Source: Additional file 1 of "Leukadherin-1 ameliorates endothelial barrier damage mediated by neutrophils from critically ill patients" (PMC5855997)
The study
The authors isolate neutrophils from the blood of healthy volunteers and of trauma and septic intensive-care patients, place them on cultured human umbilical vein endothelial cell (HUVEC) monolayers, and test how leukadherin-1 (LA-1), a small-molecule agonist of the integrin CR3 (CD11b/CD18), affects endothelial barrier function and neutrophil behaviour.

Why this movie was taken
It is the vehicle control (DMSO, no LA-1) of a pair; the companion movie has 15 µM LA-1. Neutrophils stimulated with fMLP are on a confluent HUVEC monolayer activated with TNF-α, in a dish coated with type I collagen, at 37 °C. The donor group for this movie is not stated. Single panel, bright-field, 20× objective, no fluorescent marker. The Methods give one frame every 30 s for 20 min, which fits the 41 frames; the caption says 30 min, so total duration is slightly uncertain. No clock or scale bar is given.

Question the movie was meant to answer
Without LA-1, how do the neutrophils behave on the endothelial monolayer over time, and how much, if at all, do they move?

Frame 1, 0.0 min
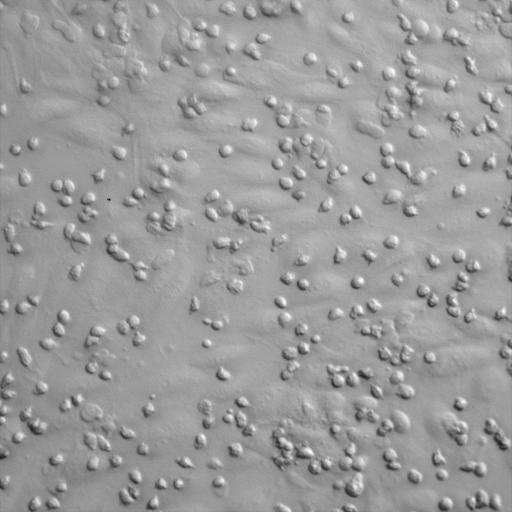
This is a model of an inflamed vessel wall. TNF-α drives endothelial cells to display selectins and ICAM-1, and fMLP acts through neutrophil formyl-peptide receptors to polarise actin and activate the β2 integrins LFA-1 and CR3. In other work, neutrophils on such endothelium adhere, crawl by repeatedly making and releasing integrin bonds, and some then cross at or near junctions. Leukadherin-1 pushes CR3 toward binding, which could slow that release. This vehicle control asks how the cells behave when CR3 turns over without the drug.

The HUVECs form a broad, low-relief sheet, their thicker central regions, probably over the nuclei, bulging as smooth elongated mounds; the borders are too faint to judge whether every junction is sealed. Hundreds of neutrophils lie on it, singly and in small clusters. Many are still compact and round, but others are pear-shaped, pointed or ruffled, consistent with fMLP-driven polarisation already under way. A few flat, low-contrast outlines among them may be neutrophils that have spread or slipped beneath the endothelium, though they could also be endothelial features. One frame cannot show which cells are firmly attached or crawling; displacement and shape change in the next frames will test that.

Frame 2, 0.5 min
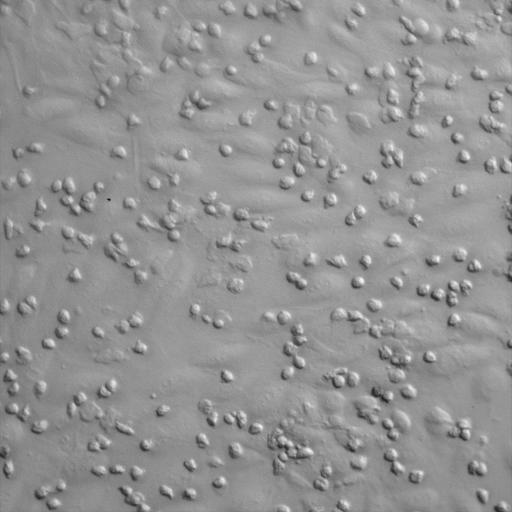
Many neutrophils are already crawling: within 30 s they shift by roughly half to one cell diameter and change outline, while the endothelial mounds beneath stay put. Neighbours move by different amounts, and some round cells hardly move, so stage drift or bulk flow cannot explain it. If a neutrophil is about 10 µm wide, the movers are making roughly 10–20 µm/min, a normal amoeboid pace, although matching cells within crowds is uncertain. This speed probably reflects actin-driven protrusion at the front, with integrin bonds released at the rear. The stationary cells may be firmly held or not yet polarised.

Clusters also rearrange: three neutrophils overlapping a large smooth mound move off its edge and expose it, so these contacts are not permanent.

Several flat outlines have shifted or changed shape too, making spread neutrophils more likely than fixed endothelial features for those. Whether they lie above or beneath the endothelium remains unresolved, so crossing is not yet shown.

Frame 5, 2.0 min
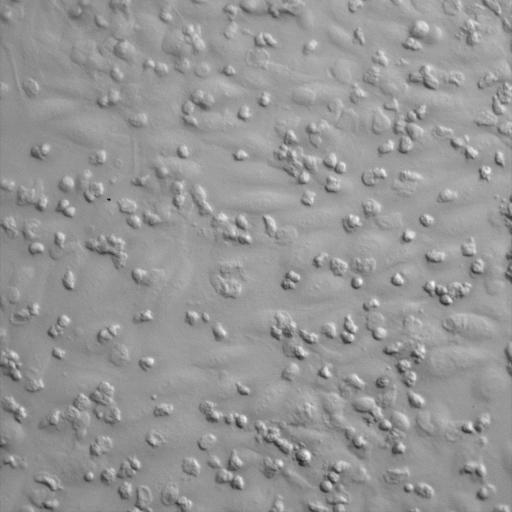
Neutrophils across the field ruffle and spread almost together: between 0.5 and 1.0 min their typical relief falls by about a sixth, then partly returns by 2.0. The endothelium keeps its relief meanwhile, so the cells themselves have flattened. Isolated human neutrophils given a sudden pulse of fMLP also spread first and then become motile (PMC10245588), so this shared wave probably reflects recent stimulation, although the time of fMLP addition is not given. One compact cell ruffles and thins into a broad patch within 1.5 min while hardly leaving its spot, probably by actin-driven spreading over many integrin contacts; an early step of squeezing under the endothelium would also thin it, but no passage through the sheet is visible.

Behaviour stays mixed. A nearby round cell barely moves throughout, while others travel and reshape. The movers show no shared heading, as expected if fMLP is uniform and raises motility without giving direction.

Some loose neighbours draw into tighter clumps. Neutrophil-to-neutrophil β2-integrin adhesion or local attractants such as LTB4 could do this, but so could chance meetings in a crowd. The endothelial mounds hold position, with no obvious gaps opening.

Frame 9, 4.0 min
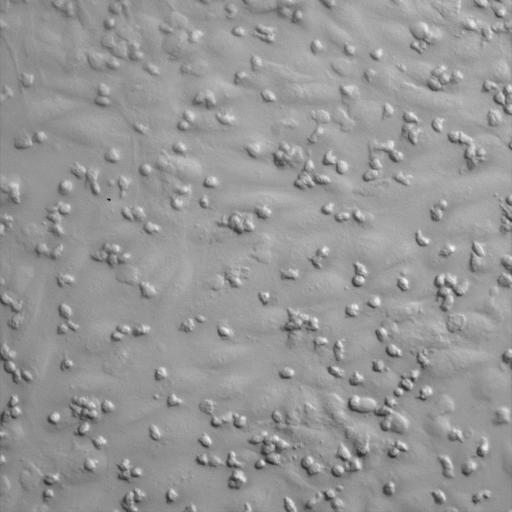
Spreading now proves reversible. A neutrophil lying flat beside the nearly stationary round cell, probably the one I described flattening, pulls in from about 3 min and by 4 min is compact and ruffled again, touching that neighbour. It stays visible throughout, so this flattening looks like a temporary spread rather than an early crossing. Actomyosin contraction with integrin release could explain it, consistent with CR3 and LFA-1 bonds turning over without the drug. Another low-relief neutrophil stays almost in place at the end of an endothelial mound for the whole interval. Firm adhesion or a position beneath the endothelium both remain possible.

Most other neutrophils keep crawling without a shared direction, and several thread between two smooth, fixed bulges in the endothelial sheet. Clusters stay fluid: a loose group gathers into a tight rosette by 3.5 min, while a chain elsewhere folds up and partly opens again. Such contacts may be adhesive, but they are not locked. The endothelium shows no obvious new gaps.

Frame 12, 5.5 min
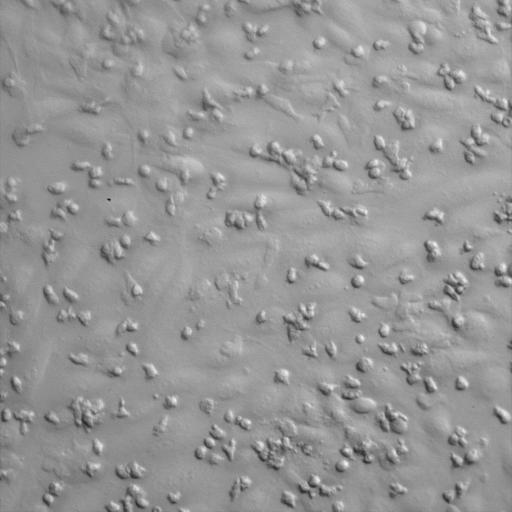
Some neutrophils now flatten abruptly while most keep crawling. In the open area below the central clusters, a compact cell loses its relief between 4.0 and 4.5 min and remains a broad, thin patch, shifting slightly, through 5.5 min. Another does much the same beside the rough patch of endothelium. In other work, neutrophils beneath endothelium look this flat and faint, so these are candidates for crossing; but the earlier reversal shows that spreading on top can look alike, and no passage through a junction is resolved. Other flat outlines lengthen or shift, fitting live, motile neutrophils.

The flatten-and-retract cell, if I have followed it correctly, now separates from its round neighbour, which stays put. Its adhesion was evidently releasable.

Neutrophils vacate one fixed endothelial bulge while others gather on the next, and several central groups join into a loose chain. This could reflect adhesion or local chemoattractants such as LTB4, although crowding remains sufficient. There is still no common heading or obvious endothelial gap.

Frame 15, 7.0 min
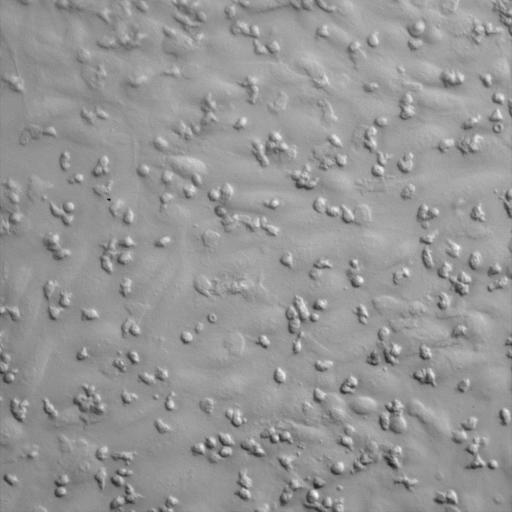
Flattening now looks like a sustained state for some neutrophils, while most still crawl at a similar pace. The cell that thinned below the central clusters remains flat and has rounded into a broad, thin-edged disc, now about 2.5 min after losing its relief. A compact cell at the end of a short row flattens likewise between 5.5 and 6.0 min and stays flat almost in place as raised neighbours shift against it.

A smooth, low neutrophil to the right of the lower crowded bulge is another candidate for a position beneath the endothelium. It keeps its soft outline while it changes shape beside a fixed endothelial mound, and by 7.0 min it lies against the mound so that the two look like one long form. Confinement under the sheet could flatten and smooth a neutrophil this way, but spreading on top remains possible, and no junctional passage is visible.

Many contacts stay releasable: the central chain breaks into separate groups, and neutrophils rearrange around the fixed bulge, uncovering more of it. The rosette in the lower left, however, has held its place since 3.5 min, although its outline keeps changing. Near-stationary round cells persist, and the endothelium shows no obvious lasting gap.

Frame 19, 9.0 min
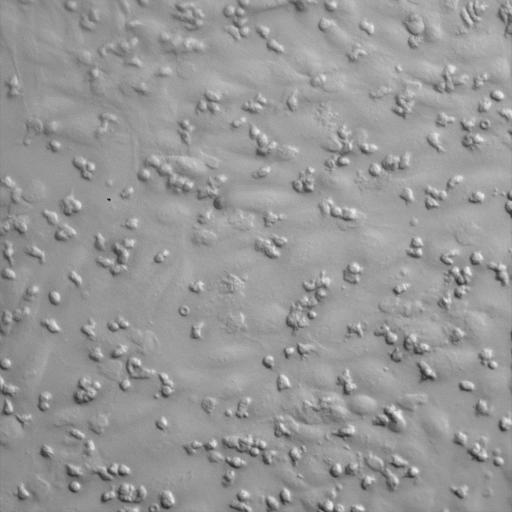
Neutrophils differ in how long they stay spread. The broad disc below the central clusters shrinks by 7.5 min and is small and compact at 8.0; by 9.0 a rough, thin patch lies almost there. If this is one cell, it has contracted and spread again within about a minute, probably through alternating actomyosin contraction and actin-driven protrusion with integrin bonds turning over. The disc beside the short row, by contrast, is still flat after three minutes, even as raised neighbours move across it.

The round neutrophil that had barely moved since the start probably joins the flat cells. A crawling neighbour reaches it by 7.0 min and overlaps it; by 8.0 a flat, box-like cell lies in its place and remains there at 9.0. Contact may have triggered its spreading, but coincidence is possible, and either firm spreading or early passage beneath the endothelium would look like this.

The low neutrophil beside the lower mound separates from it by 7.5 min, then rounds, narrows and flattens again while the mound stays. Neutrophils gather along the edge of an upper endothelial bulge, and a central cluster lengthens into a chain. Local chemoattractants, contact guidance or chance crowding could all contribute. No lasting endothelial gap is evident.

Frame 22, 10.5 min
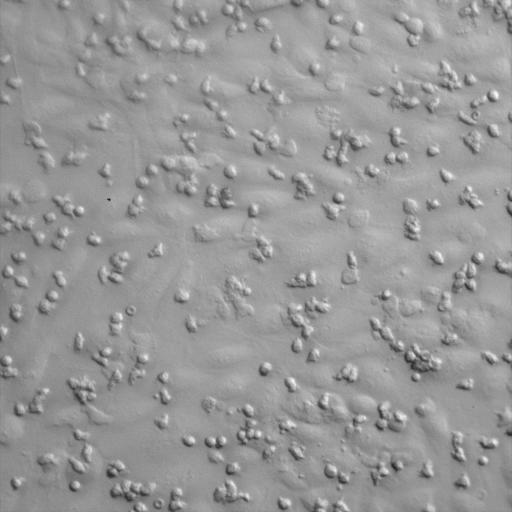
Neutrophil clusters assemble and come apart at the same time, but not all are short-lived. Right of centre, a ruffled neutrophil crawls up to a small group by 9.5 min; the group tightens by 10.0 and is a dense rosette by 10.5, with three neighbours lined up toward it. Meanwhile the central chain bends, then breaks into separate groups, and neutrophils packed on a lower endothelial bulge spread out around it. The lower-left cluster instead keeps its place, as it has since 3.5 min, while its outline changes from frame to frame. Local LTB4 signalling or β2-integrin contact could hold such a group, but simultaneous dispersal elsewhere argues against one field-wide attractant; chance meetings remain possible.

Spreading also varies between touching cells. In an isolated pair, the neutrophil that flattened by 8.0 min shows a clear box-shaped outline by 9.5 and stays flat through 10.5, while its partner stays raised. This may be firm spreading or early passage beneath the endothelium. A flat neutrophil farther down moves to the end of an endothelial mound and regains some relief, probably by contracting.

Crawling remains brisk, without a shared heading or obvious endothelial gaps.

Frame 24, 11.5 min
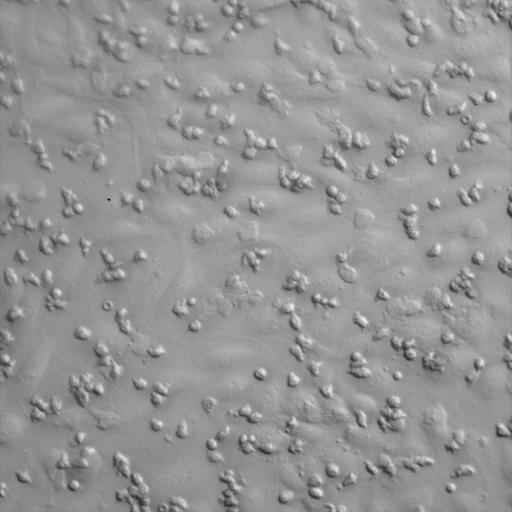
Crowding is not drawing neutrophils steadily into the new rosette. By 11.0 min two cells from its edge lie beside the nearest of the three lined-up neighbours, forming a separate small group by 11.5, while a smaller, still dense core stays together. That neighbour hardly moves, the next flattens in place, and the farthest edges away. I read the line-up as possible recruitment; its behaviour now weakens the case for a strong LTB4 signal there and favours chance contact with reversible adhesion, though a brief local signal remains possible.

The box-shaped neutrophil in the isolated pair has been flat for about 3.5 min, rounding into an oval while its raised partner keeps contact. It remains a candidate for crossing, but firm spreading fits equally well. The neutrophil that regained relief at the end of an endothelial mound thins again over it by 11.5 min, another switch between contraction and spreading.

Elsewhere, neutrophils still crawl without a common heading, one stretched into a long teardrop, while the endothelium shows no obvious gap.

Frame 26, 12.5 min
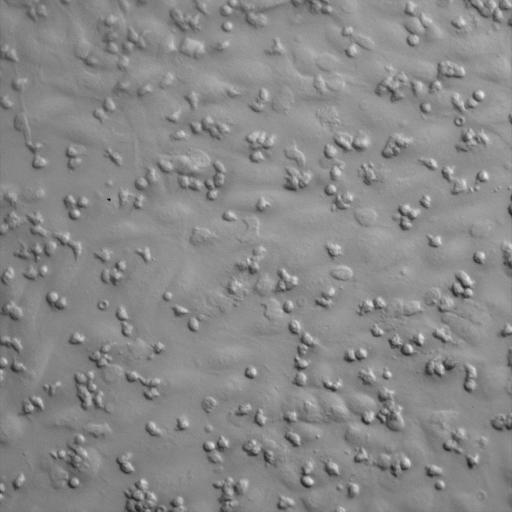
Flat neutrophils can now be seen to let go of raised neighbours without changing state. In the isolated pair, the partner separates by 12.0 min and ruffles nearby at 12.5, while the thin cell stays flat as a smooth oval that has shifted only slightly. It has now been flat for about 4.5 min, still consistent with either firm spreading or a position under the endothelium. Another neutrophil thins beside the top of the central line by 12.0 min and sends out a pointed extension.

Near the left edge, a flat neutrophil draws out a thick tail. The tail is bent like a hook at 11.5 and 12.0 min and straighter at 12.5, and its tip stays at one spot beside a raised neighbour. It is probably a uropod whose adhesions have not let go. A fainter line above it was there from the start and is more likely an endothelial border.

Groups keep exchanging members: a stack of three disperses as the central line tightens.

The neutrophil at the lower mound spreads further, into a thin, ragged sheet that masks much of the mound's relief; the mound's edge stays where it was. No gap is resolved.

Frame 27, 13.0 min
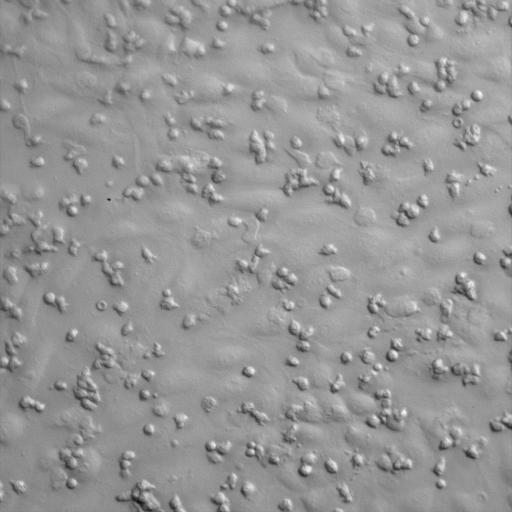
Neutrophil contacts keep turning over: the central line breaks, leaving three cells grouped at its top and two spaced out below, and a nearby touching pair separates. In the lower-left crowd, the cluster that has held its place since 3.5 min becomes jagged and pointed within 30 s, so tight packing does not stop its cells protruding.

The long-lived flat neutrophil from the isolated pair changes from a smooth oval to an angular patch without moving far. It is evidently still deformable, though this does not settle whether it lies above or below the endothelium. The thinned cell beside the central line becomes a faint, rough patch without its clear pointed extension.

At the left edge, the flat cell's tail bends back into a hook, but its tip stays put next to a raised neutrophil. The body therefore moves on a rear that is still anchored, and the bend reflects slack rather than release. Another thin tail trails from a raised neutrophil above centre. The endothelium shows no obvious gap.

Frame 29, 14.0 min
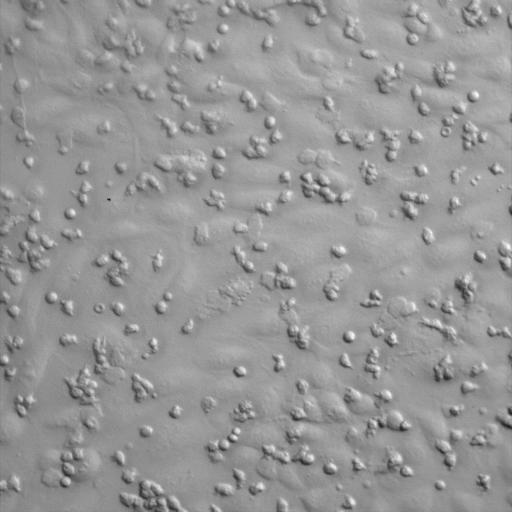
Neutrophils keep switching between spreading and contraction, some within 30 s. In the lower right, a broad, rough, flat cell beside the endothelial mound at 13.5 min is replaced in nearly the same place by a small, ruffled one at 14.0. If it is the same cell, it has probably contracted by actomyosin while releasing its spread contacts; the mound it had been covering is plainly visible again. The long-lived flat neutrophil stays low but becomes rough and drawn out as raised neighbours close in on it, so it is alive and deformable, still without visible junctional passage. Near centre, a thin tail gives way to a faint flat oval.

Grouping runs both ways. Separate central groups join into a dense cluster, while a lower-right chain forms by 13.5 min and breaks by 14.0. These contacts form and release on a similar timescale, unlike the lower-left cluster, which keeps its place.

At the left edge, the flat cell's tail is straight again, and its tip still has not moved, although a raised neutrophil now covers it. This fits a stretched, anchored uropod under tension; the line running up from it to another raised cell probably follows an endothelial border. No endothelial gap is evident.

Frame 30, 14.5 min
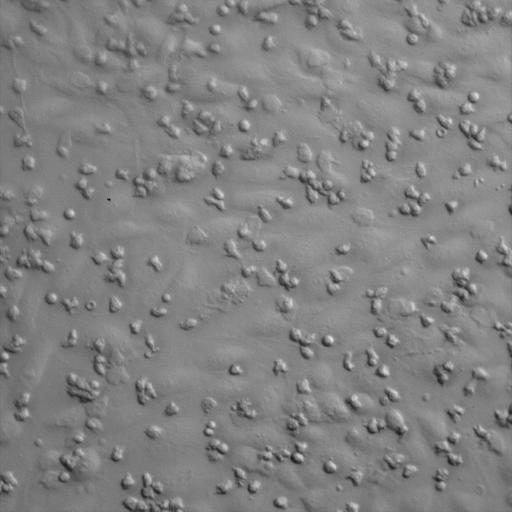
Contacts between neutrophils loosen in some places and form in others, so the dense central cluster I described at 14.0 min was brief: by 14.5 it has opened into a chain, and the two flat cells beside it have moved apart. In the lower right, a long, pointed ruffled profile is replaced by a compact wedge-shaped cell and a separate ruffled one, so it was probably two touching neutrophils.

One smooth, round neutrophil appears to have moved more than its own width without visibly polarising, while other round cells hold still. If it is the same cell, weak attachment and a push from neighbours are as likely as crawling, so displacement alone does not prove active migration.

A faint, thin-edged oval becomes clear near the right edge, and another neutrophil lies against a long flat patch lower down. Both could be spread or sub-endothelial cells. At the left edge, the flat cell and its straight tail are nearly unchanged, as expected if the rear is still anchored.

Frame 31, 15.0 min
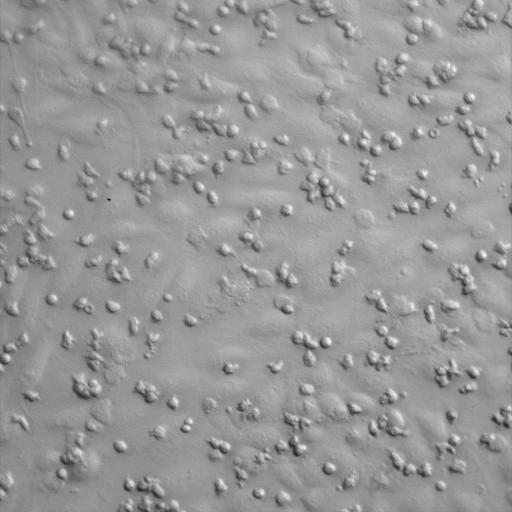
Flat neutrophils keep remodelling quickly. In the lower right, the long patch with a raised neutrophil against it becomes a broad, rounded disc within 30 s, while the raised cell stays ruffled at its rim. An endothelial mound would be unlikely to reshape so fast, so the patch is probably a spread neutrophil pulling in one end by actomyosin. Whether it lies above or beneath the sheet is still unresolved.

At the left edge, the raised neutrophil that covered the tail's lower end has moved off, exposing a small knob at the tip. The flat cell and its tail together now span about three cell diameters, so the rear is probably a uropod held by adhesions that have not released. In mouse vessels, neutrophils stretch like this when the uropod is slow to let go after crossing (PMC10431918); crossing is not shown here.

Nearby neutrophils crowd around one smooth, stationary bulge, one stretched along its lower edge, while the compact trio above opens into a looser, spiky group. Crawling remains brisk and without shared direction, with no obvious endothelial gap.

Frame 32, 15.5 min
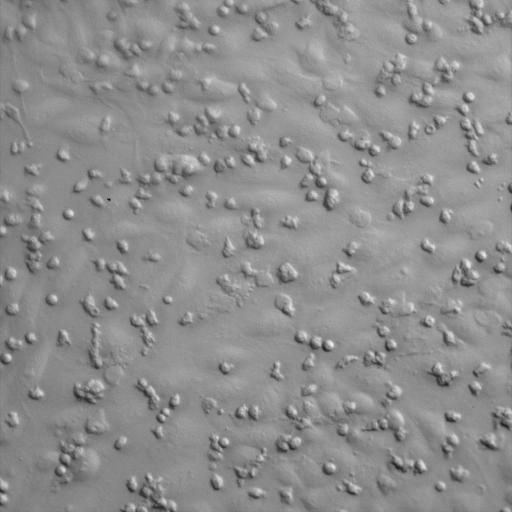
The spread-and-contract cycle continues, and its clearest case favours a neutrophil over an endothelial mound. In the lower right, the broad disc with a raised cell at its rim is gone by 15.5 min, leaving one compact, ruffled profile in nearly the same place. The flat cell has probably contracted by actomyosin against its neighbour, although thinning below visibility could also hide it. Either way, this is not convincing evidence of crossing.

Neutrophils rearrange around the smooth bulge: the cell stretched along its lower edge is replaced by a compact one at its end, and a pointed profile extends away on the other side. Elsewhere a short central chain packs into a rosette, while neutrophils beside the rough endothelial patch form a narrow, segmented file, perhaps following an endothelial edge.

At the left edge, the flat cell becomes thinner and more drawn out while the strand's knobbed tip stays put, fitting an anchored process. Several isolated round cells remain stationary, and no endothelial gap is evident.

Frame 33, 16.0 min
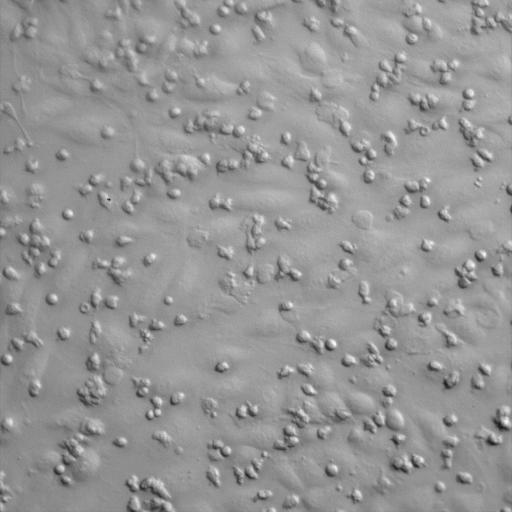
Several neutrophils now show a broad, thin-edged sheet beside a raised body. Right of the central clusters, a compact ruffled profile is replaced within 30 s by a small raised cell at the edge of a faint oval, and similar outlines appear beside other raised cells nearby. Either actin-driven lamellae have spread quickly, or raised neutrophils have moved off flat neighbours they were hiding. This shows that a compact profile can conceal a flat cell, so my contraction reading at 15.5 min is less secure; none shows passage through a junction.

One lower-right neutrophil becomes elongated, its broad end displaced and a small knob left near its old position. This fits a front advancing ahead of a still-attached rear (uropod), though a second small cell is possible.

Contacts keep releasing: the narrow file splits, a ruffled lower-right group separates, and neighbours uncover more of the smooth bulge. In the row of three, the middle cell roughens while its neighbours stay round. The left-edge strand's tip remains anchored, and no endothelial gap is evident.

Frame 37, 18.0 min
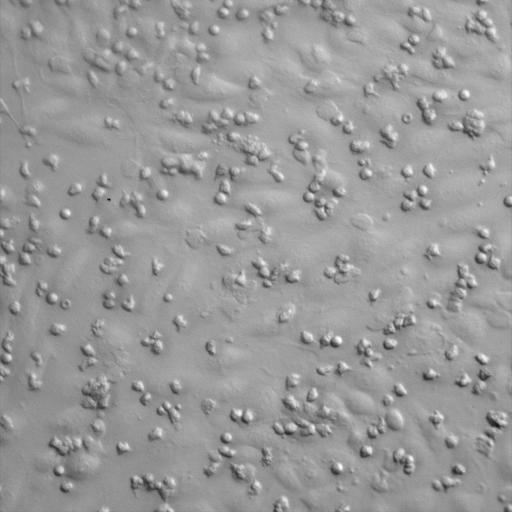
Neutrophil crawling still depends on releasing adhesions, and rears that fail to release stand out. The elongated cell in the lower right pulls in its small rear knob by 16.5 min, becomes compact and then pear-shaped, and travels little; one cell with a retracting uropod fits better than two cells. The left-edge cell instead moves to the edge of view on a thin, straight tail about four cell diameters long, its tip unmoved.

Two small ring-like bodies, possibly residual red cells, creep in roughly the same direction, suggesting weak medium drift. Round neutrophils nearby hold still and others crawl different ways, so most appear anchored or self-propelled.

The thin-edged neutrophil that flattened beside the short row by 6.0 min is still there, changing from a disc to a narrower oval while neighbours come and go. Twelve minutes in one place fits firm spreading or a position under the endothelium.

Above centre, neutrophils stay gathered on a patch of small granules that spreads by 18.0. Blebs from an injured cell could be drawing them, but nothing here reports cell death. A dense rosette forms in the upper right while the central vertical cluster disperses. No endothelial gap is evident.

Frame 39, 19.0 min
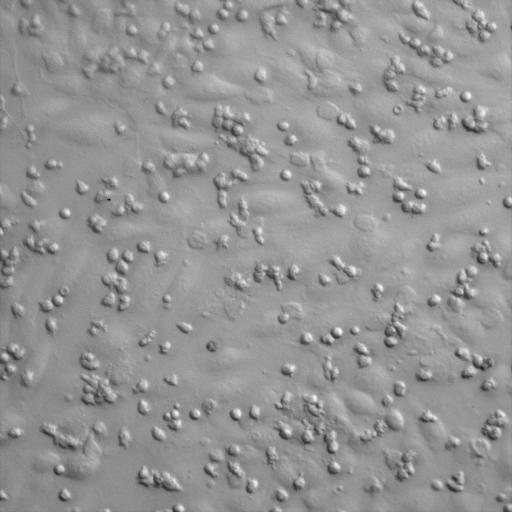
Neutrophils keep protruding, contracting and spreading within a minute, so their actin and integrin contacts remain dynamic late in the movie. Beside the rough endothelial patch, a compact cell turns angular by 18.5 min and is smooth and round by 19.0. Another stretches into a thin, jagged form and rounds up again almost in place. Both cycles probably combine actin-driven protrusion with actomyosin retraction, and neither takes the cell far.

Near the right edge, a rough neutrophil spreads into a thin-edged disc around a raised centre. Near the middle, a raised body shifts to the rim of a thin oval it had been covering, supporting my earlier point that compact profiles can hide flat cells. Neither shows crossing through a junction.

The two ring-like bodies drift together about one neutrophil width, while several round neutrophils stay put, so those neutrophils are probably anchored. The upper-right rosette opens as other groups tighten, while the lower-left cluster still holds its place. The left-edge tail thins to a fine thread, but its tip has not moved, so its rear adhesion still holds. No endothelial gap is evident.

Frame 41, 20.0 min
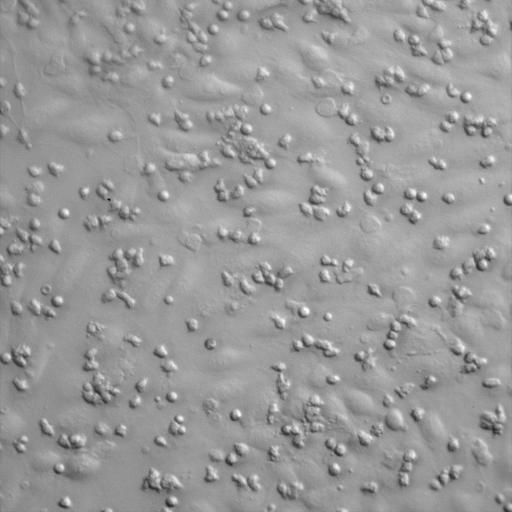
The neutrophils end the movie still crawling, with contacts forming and breaking within 30 s: in the lower right, a vertical file at 19.5 min gives way to a sideways chain by 20.0. A thin-edged disc near the right edge lengthens almost in place, consistent with remodelling actin and adhesions.

One smooth, round cell glides about two diameters without polarising, alongside a small round body and in roughly the same leftward direction as the ring-like bodies. Weak attachment and drift explain it better than crawling, while other round cells hold still, so shape alone does not reveal adhesion. At the left edge, the tailed cell's body comes back into view, with its tail tip where it has been for ten minutes.

Without LA-1, then, most neutrophils remain motile, without shared direction, throughout, as expected if integrin bonds keep releasing. A minority do not follow this pattern: the disc beside the former row has been flat for about 14 min and has shifted by only about one cell width, and the lower-left cluster has lasted since 3.5 min. Flat cells remain candidates for crossing; neither passage through a junction nor an obvious endothelial gap is visible. LA-1's effect needs the companion movie.

